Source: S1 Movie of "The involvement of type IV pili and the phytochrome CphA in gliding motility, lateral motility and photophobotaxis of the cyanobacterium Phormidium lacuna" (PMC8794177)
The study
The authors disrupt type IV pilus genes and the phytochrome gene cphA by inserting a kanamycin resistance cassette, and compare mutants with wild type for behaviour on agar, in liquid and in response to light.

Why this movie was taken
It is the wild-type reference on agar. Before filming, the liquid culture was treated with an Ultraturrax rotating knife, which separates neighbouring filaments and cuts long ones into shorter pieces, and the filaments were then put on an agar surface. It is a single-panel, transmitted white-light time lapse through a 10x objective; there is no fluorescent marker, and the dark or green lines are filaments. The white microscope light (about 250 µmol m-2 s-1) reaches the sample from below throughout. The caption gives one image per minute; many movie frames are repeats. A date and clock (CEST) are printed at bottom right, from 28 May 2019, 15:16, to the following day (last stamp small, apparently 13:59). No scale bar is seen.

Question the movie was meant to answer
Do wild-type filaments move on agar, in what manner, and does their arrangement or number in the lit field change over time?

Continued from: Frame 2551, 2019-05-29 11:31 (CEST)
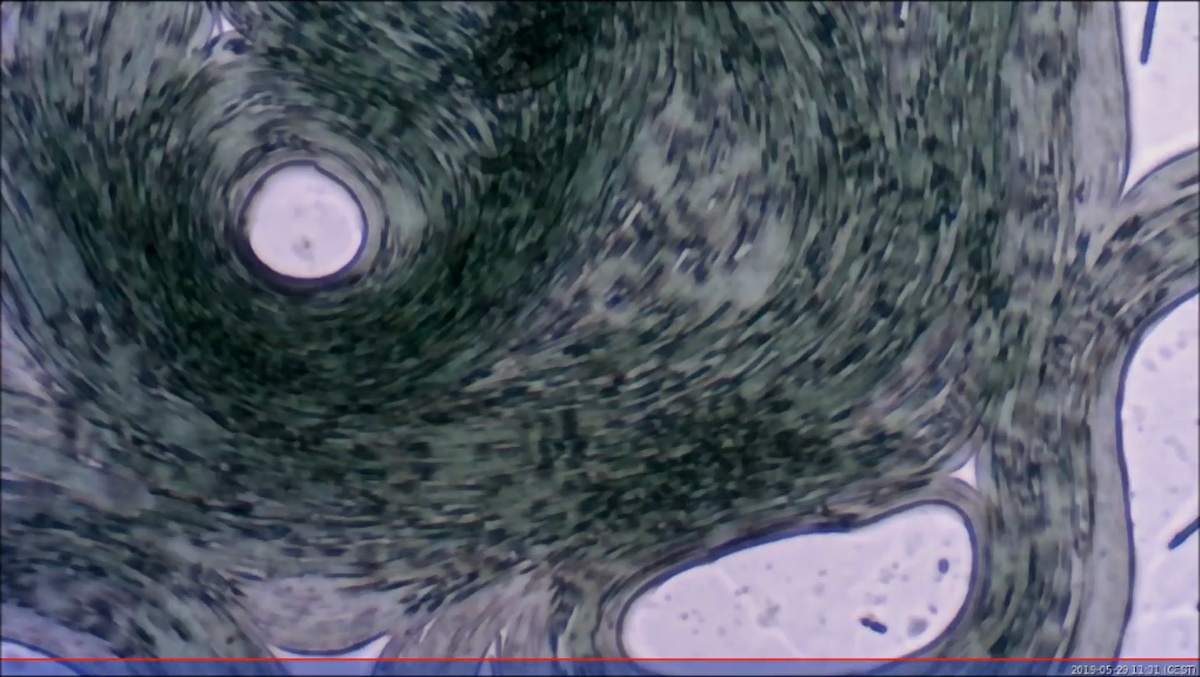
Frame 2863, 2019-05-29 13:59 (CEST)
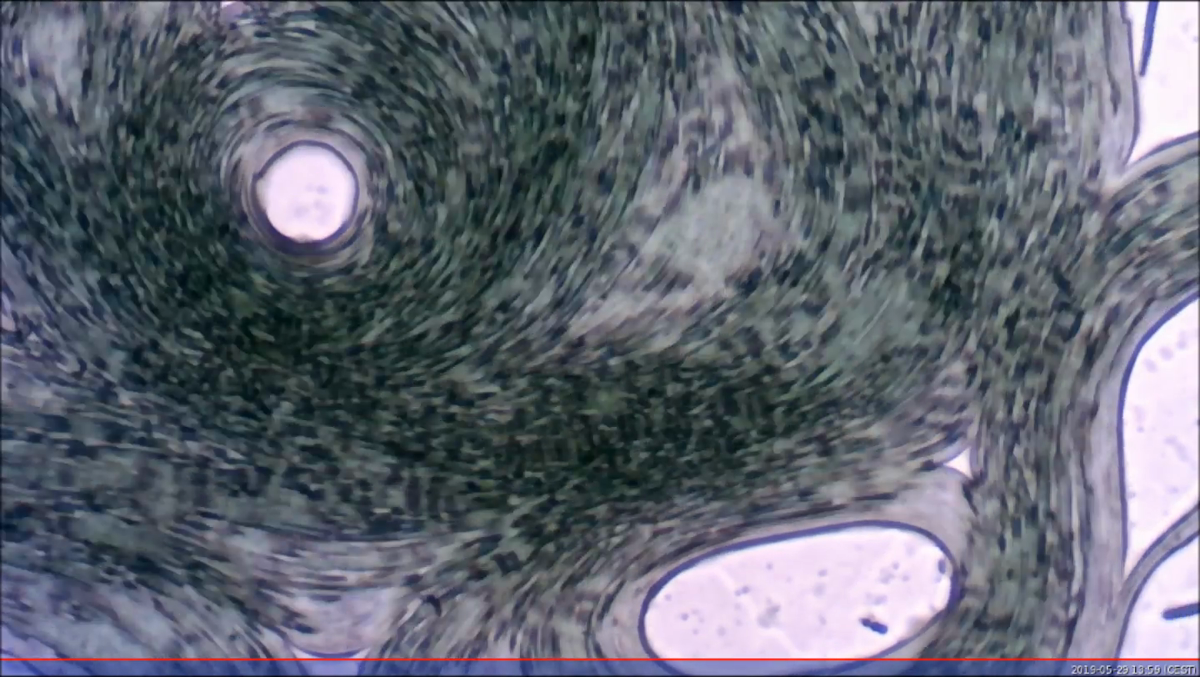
The trichomes now form one layered mat over about nine-tenths of the field and keep sealing its holes, mainly by adding filaments along the rims. Concentric trichomes narrowed the circular opening by only about a fifth until 13:34, then cut it to under two thirds of its 11:31 area by 13:53; by 13:59 it had reopened to about 70%, so the rim advances and relaxes. The lower island shrank slowly throughout, by about 14%, and became oval, while the tiny triangle beside it persists, so closure is uneven.

Layers also shifted inside. The dark patch at the top dispersed, the pale upper trunk filled and blended with the mat, and stacking now forms a broad band below the opening. The pale patch in the middle link keeps changing shape, probably where the ring and trunk streams diverge.

At the right margin, a strand seen by 11:56 was lost, but another, present from about 13:10, had become a broad bundle by 13:59, so pioneers fail or found routes. The stub inside the lower island, which shuttled in the first hours, has long been still. Wild-type filaments thus glide, reverse and accumulate collectively; whether light drives the gathering needs a dark control.

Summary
Phormidium lacuna trichomes glide along their own axes on agar, and their cells switch direction together. In related cyanobacteria, type IV pili and slime are implicated in traction, and slime ejection alone has been proposed for another Phormidium (PMC4284469); this unlabelled movie shows neither. From 15:16 to 16:01, separated wild-type filaments glided, paused, reversed without collision and slid past one another; many short rods shuttled about one place, unsynchronised. Dense streams of aligned trichomes then entered, from above by 16:17, from below by 16:39 and from the right by 16:53. This was too fast for growth, so it was immigration. By 18:52 these routes formed a network whose filaments kept rearranging, shifting between thin sheets and darker stacks. Overnight, single trichomes crossed bare agar and followers thickened some crossings into bundles (23:24 to 23:48, 02:38 to 03:30), while other crossings disappeared. Isolated rods meanwhile grew, doubling in roughly 12 hours, so growth may have added to recruitment as gaps closed; by 13:59 a layered mat surrounded a few smooth-edged openings. Cohesion is thus strong enough to hold crowds together, yet loose enough for streams to split and reroute.

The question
Wild-type filaments clearly move on agar. The frames from 15:16 to 16:01 show intermittent gliding along the filament axis, with individual reversals; later, trichomes travel in bundles. Arrangement and amount also change clearly: scattered pieces cover about 5% of the field at 16:01, a branched network about 35% at 18:52, broad layered bundles about 70% at 02:23 and a mat about 90% at 13:59. Accumulation was absent for the first 45 minutes. Individual filaments cannot be counted in the mat, so the increase is judged from covered area and darkness; the first jump is immigration, the later rise a mix of recruitment and possibly growth. The movie answers the question as asked clearly, but it does not show why filaments gather. P. lacuna is known to collect in lit areas, with evidence for a light trap (PMC13383048), but without a dark or unlit comparison, attraction, trapping and chance arrival remain possible here.

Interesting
1. One stub in the lower island shuttled by over half its length until about 17:30, became still by about 22:00, and lengthened only about 10% in 22 hours, while other isolated rods grew by about 60% in eight to nine. Motility may fail when a cut piece cannot grow, or the stub may have stuck; the measurements are sure, the cause is not. Viability staining, and laser-cutting motile trichomes to set lengths, would separate these.

2. Followers repeatedly thickened a pioneer's crossing, but several crossings failed even with followers, and trichomes crossed the left island on one line several times before a bridge lasted. Deposited slime may guide recruits, with persistence depending on whether traffic can merge at both ends. The pattern is well supported, the slime role only moderately; filaments confined to probable slime tracks are known elsewhere (PMC12286601). Label the slime with lectin, remove pioneers, and see whether new filaments reuse their tracks.

3. Openings became smooth ovals or circles ringed by concentric trichomes, and the left one shrank slowly before narrowing fast and partly reopening. Bending stiffness may oppose closure while recruits drive it; surface tension is an alternative. The geometry is certain, the mechanics speculative. Track ring filaments, measure their stiffness, vary agar wetness, and compare with pilus mutants artificially packed into rings.

